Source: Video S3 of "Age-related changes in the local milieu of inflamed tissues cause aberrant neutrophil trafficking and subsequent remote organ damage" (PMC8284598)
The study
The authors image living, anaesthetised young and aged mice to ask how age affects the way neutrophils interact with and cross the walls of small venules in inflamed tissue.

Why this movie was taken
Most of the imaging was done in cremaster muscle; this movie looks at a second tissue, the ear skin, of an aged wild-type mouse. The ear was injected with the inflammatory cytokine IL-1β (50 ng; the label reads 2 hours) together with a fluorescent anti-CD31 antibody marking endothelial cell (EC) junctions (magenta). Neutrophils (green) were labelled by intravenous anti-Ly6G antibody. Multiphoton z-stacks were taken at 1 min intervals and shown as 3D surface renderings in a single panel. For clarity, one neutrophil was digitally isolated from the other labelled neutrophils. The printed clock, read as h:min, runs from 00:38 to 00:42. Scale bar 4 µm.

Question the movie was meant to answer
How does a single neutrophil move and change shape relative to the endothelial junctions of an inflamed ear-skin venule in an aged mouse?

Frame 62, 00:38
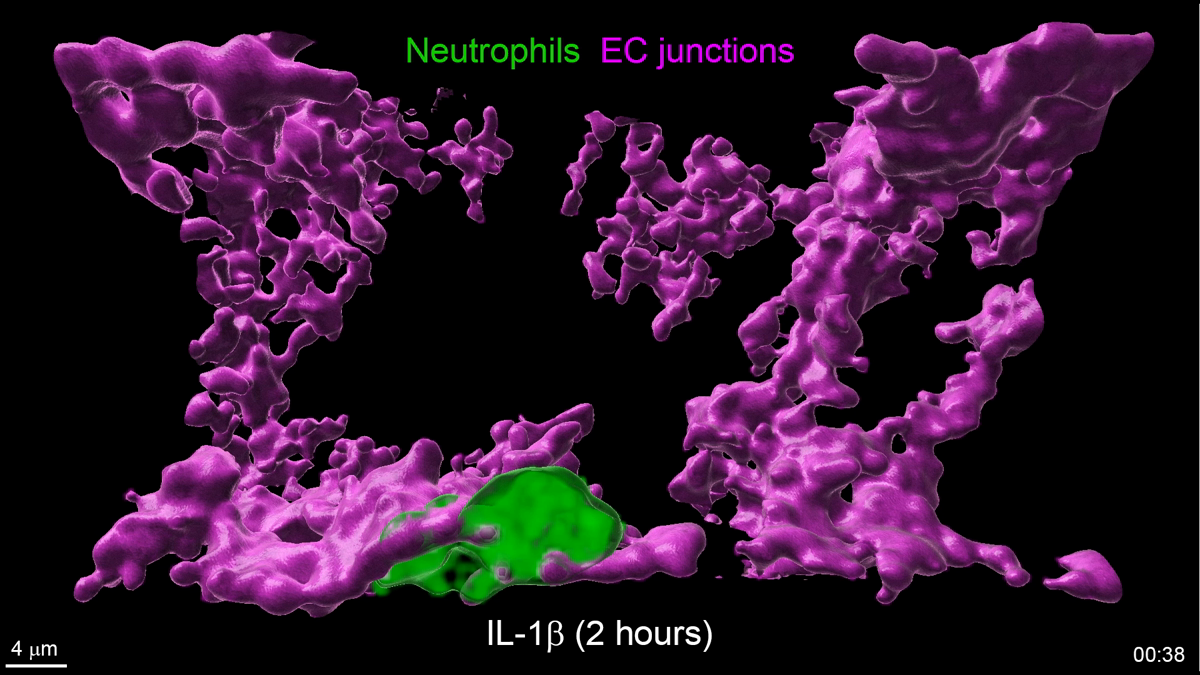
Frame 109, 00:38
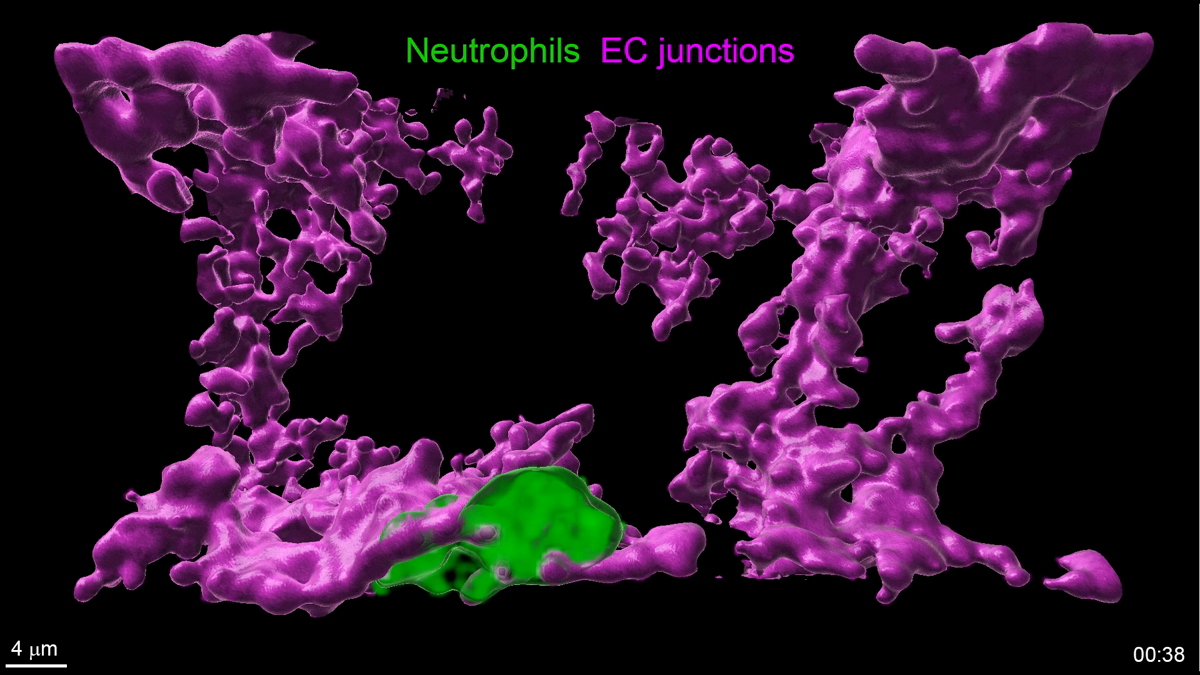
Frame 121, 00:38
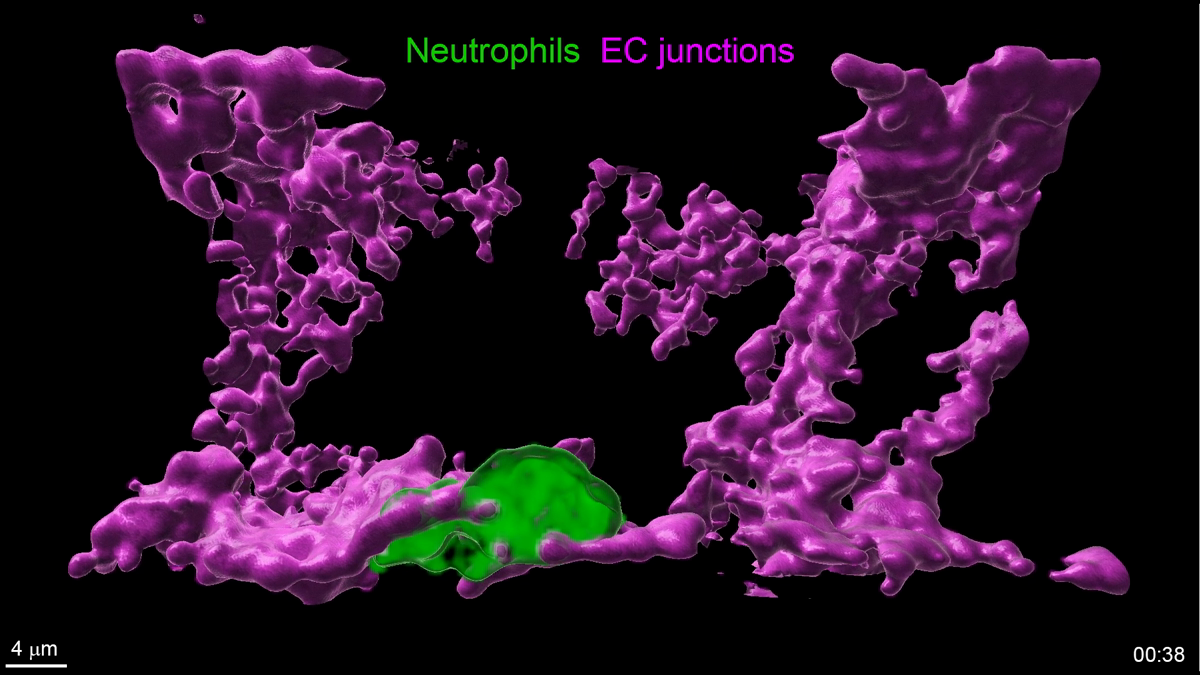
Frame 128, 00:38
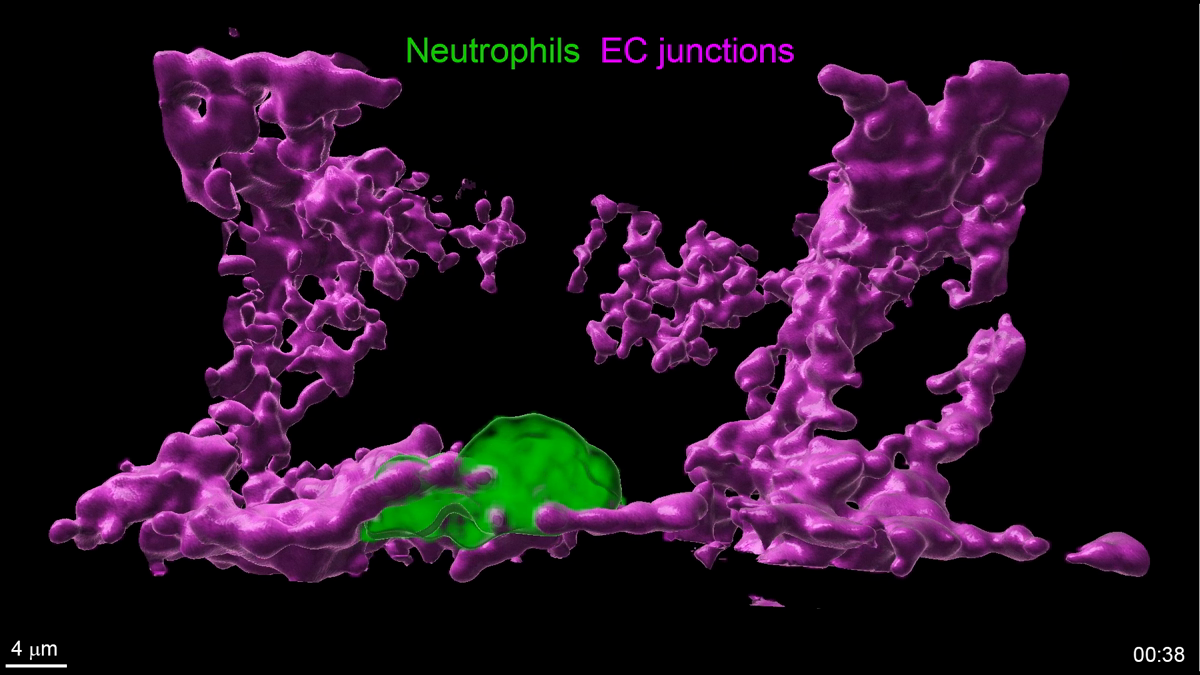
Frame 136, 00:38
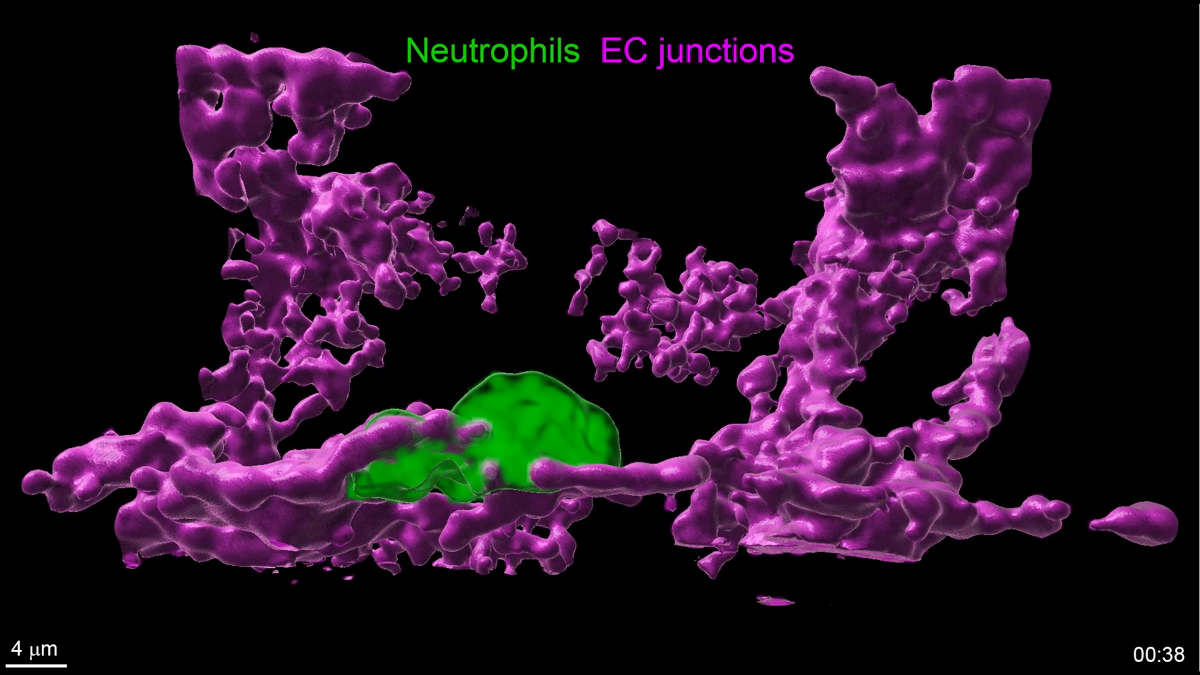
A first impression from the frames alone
A partly crossed neutrophil withdraws its subendothelial part and ends on the luminal side within a few minutes. Seen: at 00:38 the neutrophil lies on both sides of a CD31 strand, with a thin part labelled subendothelial. At 00:39 only a small basal lobe remains, at 00:40 a taper, and by 00:41 a compact oval labelled luminal. Known: neutrophil crossing is usually outward, and reversal has been reported as a minority behaviour in other inflamed venules. Inference: entry into the junction did not commit this cell to exit, and reversal is not confined to cremaster muscle. The outward entry was not seen, and one cell says nothing about how often this happens or about age.

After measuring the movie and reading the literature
Neutrophil backs out of an ear-skin venule wall
In inflamed ear skin of an old mouse, one white blood cell that had pushed part of its body through a small vessel's wall appears to pull back within about three minutes and end up inside the vessel, the same event the authors title, describe and count.

What cannot be tested comes first. The clip has no basement-membrane label, raw sections, late view from below or visible neighbours, so the cell's starting depth, final luminal position and identity are inferred from surface renderings. It is one cell in one venule.

Within those limits the observation holds. Four distinct renderings exist; the visible state changes only at frames 272, 292 and 332, and 00:42 repeats 00:41. At 00:38 a tilted view shows a thin part of the neutrophil exposed beneath a CD31 strand, with the rounded body on the lumen side. That part becomes a lobe, a taper, then nothing visible.

Measurements are mixed. Solidity rises 0.76, 0.85, 0.92, 0.94 and width falls from 16.6 to 11.6 um. Camera tilt alone gives only 0.711-0.768 and 16.7-19.7 um. But strand cover explains over half of the compactness change: counting covered area as cell gives 0.87, 0.92, 0.94, 0.96. Silhouette area doubles before halving, and a wall-line measure was uninformative. Compactness also varies during normal crossing in the control movie, so it does not show direction; direction rests on the strand geometry seen at 00:38 and the side views afterwards.

Reverse migration remains the best reading, about 88%. A rendering artefact, a swapped cell or a merely probing luminal cell are less likely. Cause and mechanism, outward entry, release into flow, frequency and age effect are untested here.

Two of three other movies show a reversing cell, and the young control shows outward crossing. The authors chose these clips, so they give no frequency, and none is ear skin.

The finding is the paper's own. The title card names it. The caption describes the same retraction, and the text gives about 12% of crossings in aged ear skin. Fig 2M plots this, with none in mast-cell-deficient mice; Fig S2M gives the total crossings. The Methods definition includes partial crossings that retract. The nearest other paper opened, PMC7190919, describes rapid retraction from junctions in cremaster venules under other stimuli. Nothing is left as new.

The reader's inference that reversal is not confined to cremaster is right and already reported; non-commitment is fair for this cell, given an unseen outward entry. The caution about frequency and age is also right. I found no young ear-skin reversal frequency in what I read, which this movie cannot supply. Score: real, correctly read, already reported.

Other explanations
1. Surface segmentation or threshold artefact, about 7%. For: area doubles then halves; the CD31 surface is rebuilt each minute; strand cover explains more than half of the compactness change. Against: the order of shapes holds at four thresholds apart from a near tie of the last two, and the basal part is lost while the body remains.
2. Different neutrophils at successive times, about 3%. For: 1-min sampling, neighbours removed. Against: the object stays by the same gap with intermediate shapes at 00:39 and 00:40. Inference, not proof.
3. Luminal cell that never truly got beneath the endothelium, about 2%. For: no basement-membrane label. Against: view from below at 00:38.
Camera turning alone is tested and rejected as a sole cause: tilt within 00:38 does not reach the later solidity or width values.

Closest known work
PMC8284598 (source; passages and figures opened): same event, same movie, same wording. Nothing is left as new.
PMC7190919 (opened at passages): nearest other paper. Neutrophils that extended protrusions through junctions rapidly retracted and returned to blood; 20-40% of TEM events with LTB4 or ischaemia-reperfusion, under 5% with IL-1beta alone. Same behaviour; differs in tissue and stimulus. What remains different is aged ear skin, already reported by the source.
PMC4504024 (opened at passages): reversal after ischaemia-reperfusion, LPS (26.4% of TEM events) and LTB4 in cremaster; ear skin used for fixed JAM-C staining and remote organ effects. Differs in tissue imaged live and in age.
PMC8459396 (opened at passages): no matching reversal passage returned.
PMC7753044 and PMC4740794 (abstract openings only): return to blood in inflamed brain; reverse-migrated neutrophils in pancreatitis.

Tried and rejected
Wall-line fraction below the strand: 0.06-0.09 in all four side views, no separation of start and end. It missed the outer part that can be seen, so its null result does not count; the 0.45 in the tilted view has no later tilted partner.
Projected area as a measure of crossing: rejected, since it doubles and halves.
Raw solidity as a pure shape measure: partly rejected, as strand cover contributes; the corrected values keep the order. A first attempt at this correction failed with a software error and was rerun.
Solidity in other movies: mid-crossing 0.80-0.82 to 0.93-0.96 in mmc4, 0.77 to 0.94 in mmc6, but noisy with camera turns, and the normal-crossing control mmc3 also varies (0.76-0.97) with no clean direction. Compactness therefore tracks shape, not crossing direction, and does not by itself diagnose reversal.
Literature search for skin reversal elsewhere found none among the results.

